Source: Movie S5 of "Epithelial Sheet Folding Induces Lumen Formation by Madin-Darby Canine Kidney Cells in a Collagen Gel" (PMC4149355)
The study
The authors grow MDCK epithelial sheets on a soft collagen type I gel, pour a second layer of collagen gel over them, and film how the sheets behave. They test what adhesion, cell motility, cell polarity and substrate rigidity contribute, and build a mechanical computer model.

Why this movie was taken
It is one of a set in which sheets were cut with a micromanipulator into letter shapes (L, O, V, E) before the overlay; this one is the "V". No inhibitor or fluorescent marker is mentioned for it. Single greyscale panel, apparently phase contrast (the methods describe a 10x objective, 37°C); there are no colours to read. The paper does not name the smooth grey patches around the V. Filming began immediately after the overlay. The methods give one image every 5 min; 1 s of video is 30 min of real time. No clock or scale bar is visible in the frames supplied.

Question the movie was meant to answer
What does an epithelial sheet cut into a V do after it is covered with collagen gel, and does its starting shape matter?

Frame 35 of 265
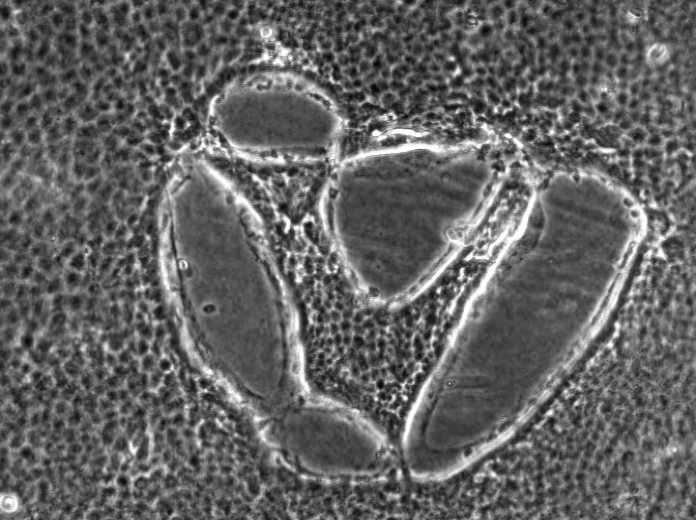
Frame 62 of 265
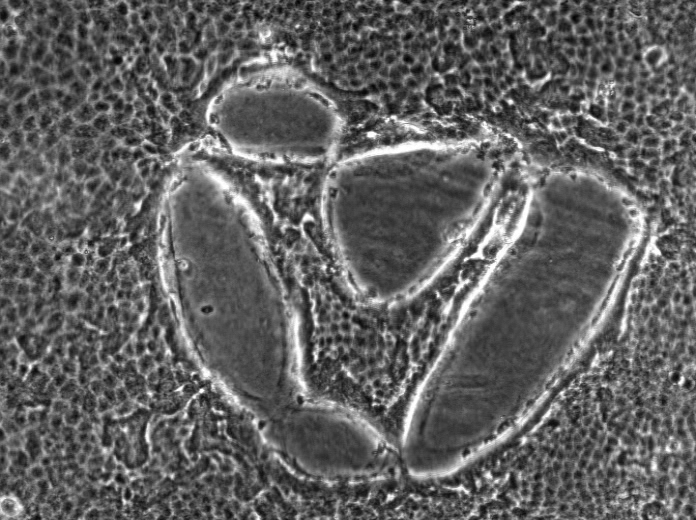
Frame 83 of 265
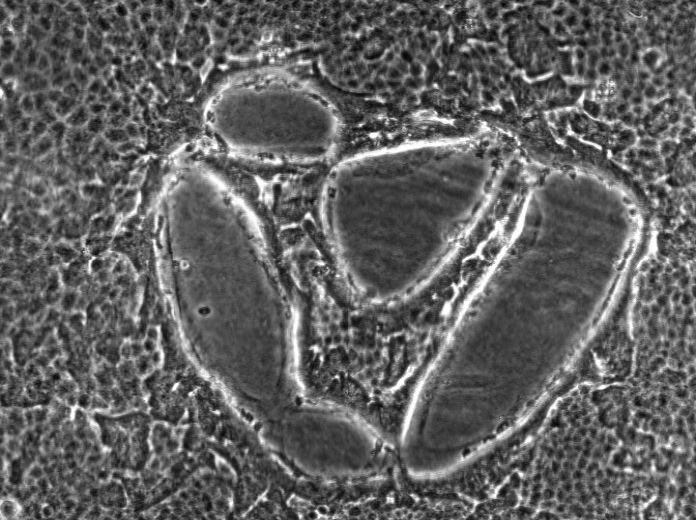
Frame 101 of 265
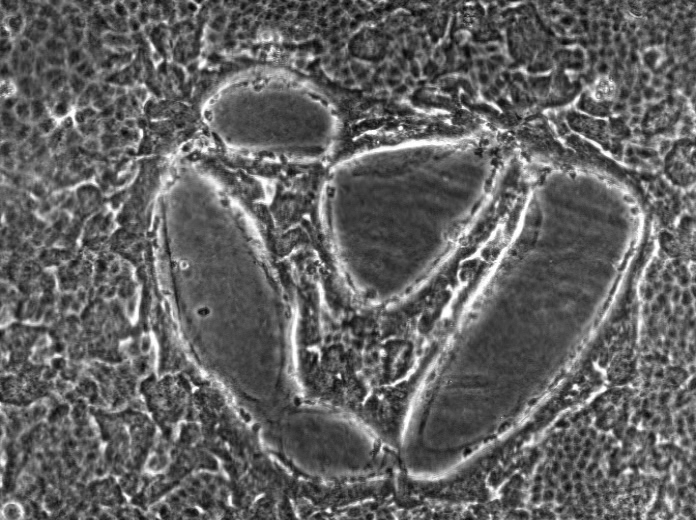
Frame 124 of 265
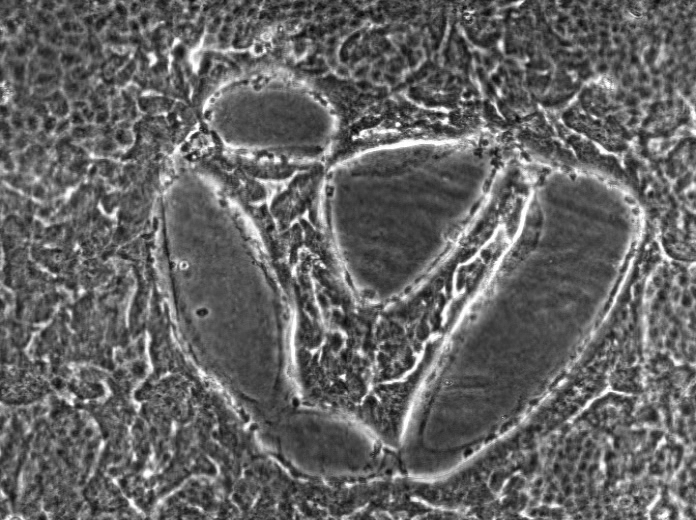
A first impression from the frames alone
A separate remodelling patch seems to start inside the V, away from its edges. Frames: around frames 46-61 a dark elongated streak appears among intact cells in the junction. By 76-83 it is a dark patch. By 91-106 bright lines outline it as a closed four-sided figure with a seam inside, while mosaic cells still separate it from the nearest margins. By 114-121 it merges into the general network. Inference: layering, buckling or local delamination may begin inside a cut shape as well as at its free edge, which a pure edge-folding account does not predict. A fold from a margin would first have to cross the mosaic that is still intact around the patch. The notes describe this behaviour only for the outer sheet. A fluid pocket under or over the cells is another possibility.

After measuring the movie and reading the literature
Dark cell group partly enclosed by folding fronts
One small dark group of stretched-looking cells does appear inside the cut V before any folding edge visibly reaches it, but it is not isolated for as long as claimed, and whether it is a second layer cannot be told without depth images.

The test that would settle this, a depth image of the patch, cannot be made from this movie; what follows concerns one patch in one V.

When an MDCK sheet is covered with collagen gel, its free edge folds over and migrates inward. The question was whether a patch in the junction of the V begins to layer by itself, away from any edge.

The early part is real. From about frame 46-50 a paired dark streak, roughly 17 by 45 pixels, lies among cell mosaic on all sides. A seam brightens along its middle and the distance between its dark bands grows from 10 to 27 pixels by frame 126. Drift, duplicated frames and a brightness step at frames 34-38 do not explain it.

The claim of isolation until frame 106 does not hold. Of four sides, one (lower right) is a bright line moving inward, with granular sheet behind it; part of its apparent jump is a hand-over between two lines, followed by a shift of about 6 pixels over frames 78-103. One (top) is a line that appears in place at frame 70-74, just after the mosaic between it and the notch margin is lost; contact with a fold is inferred there. Two (left, upper right) keep mosaic, as the first reader said.

What the patch is remains open. I favour a few elongated or height-changed cells in a single layer, then enclosed by folds. Nearby cells are also stretched along the margin, and in Fig. S2A the authors draw the 4 h leading edge around this area, leaving it on the unfolded side. Its texture differs from the lower-left folded zone, but the notch zone also failed to match that zone, so texture carries little weight.

Several results cut against this reading: the streak precedes contact by about 20 frames, two sides are not fronts, and the top line did not travel. Others weaken the independent-layering reading: no clear equivalent in 0 of 4 other phase-contrast movies, by eye and with only 3 of 4 enlarged, and a similar-looking outer-sheet figure whose contrast fell while that of the V patch rose. Fig. S3 does show interior streaks ahead of the front, and the paper cites lumens forming on glass after overlay without migration.

So: a real local appearance, an overstated isolation and an untested mechanism. Edge folding is not seriously challenged by one such patch.

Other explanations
1. Margin-independent remodelling (buckling, delamination, small lumen or second layer), about 20%. For: early isolated start, widening, internal seam; closed or part-closed figures in the outer sheet, e.g. x 105-150, y 410-470 at frames 76-97. Against: one patch only; 0 of 4 other movies; in the one outer figure measured contrast fell (about 33 to 22, frames 50-98) while in the V patch it rose (25 to 46), so the two may not be the same thing.
2. Fluid pocket or dome, about 10%. For: bright seam, slow widening. Against: no rounded halo or collapse seen; nothing diagnostic.
3. Cells or processes from a margin passing unseen under or over the mosaic, about 8%. For: altered notch zone 20-30 px above. Against: mosaic visible on all sides at frame 50.
4. Pure focus, compression or display artefact, about 2%. The brightness step at frames 34-38 precedes the streak, which persists more than 50 frames while neighbouring mosaic stays sharp.

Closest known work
Nearest opened paper: PMC4149355 (the source). Same: its Fig. S2A outline encloses this area as the remaining unfolded sheet. Differs: no comment on the dark group, its seam or its early start. Its Discussion cites a study on glass (ref. 6, not opened) in which overlay gave polarity reorganisation and lumens without migration; that would allow interior starts. PMC3633931 (opened only by searching 'overlay'/'overlaid', no match): not informative. PMC10690596 (not opened, abstract): fluid-filled domes in confluent epithelial sheets, without an overlaid gel. Older collagen-overlay papers recalled from memory were not found and are leads only. Left as new: only the early appearance of one dark, seamed cell group inside the V before visible contact with a front.

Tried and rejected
Dark-threshold blob tracking fused with the background in many frames; used only for rough size. Fine/cell-scale texture as a folded/unfolded classifier failed its own check: the notch zone did not behave like the lower-left folded zone. Contrast in one outer-sheet figure went the opposite way from the V patch. An automatic frame-by-frame trace of the patch outline to a margin was not achieved; contact times come from line profiles and zone contrast. The other movies were searched by eye in sampled frames, not counted.

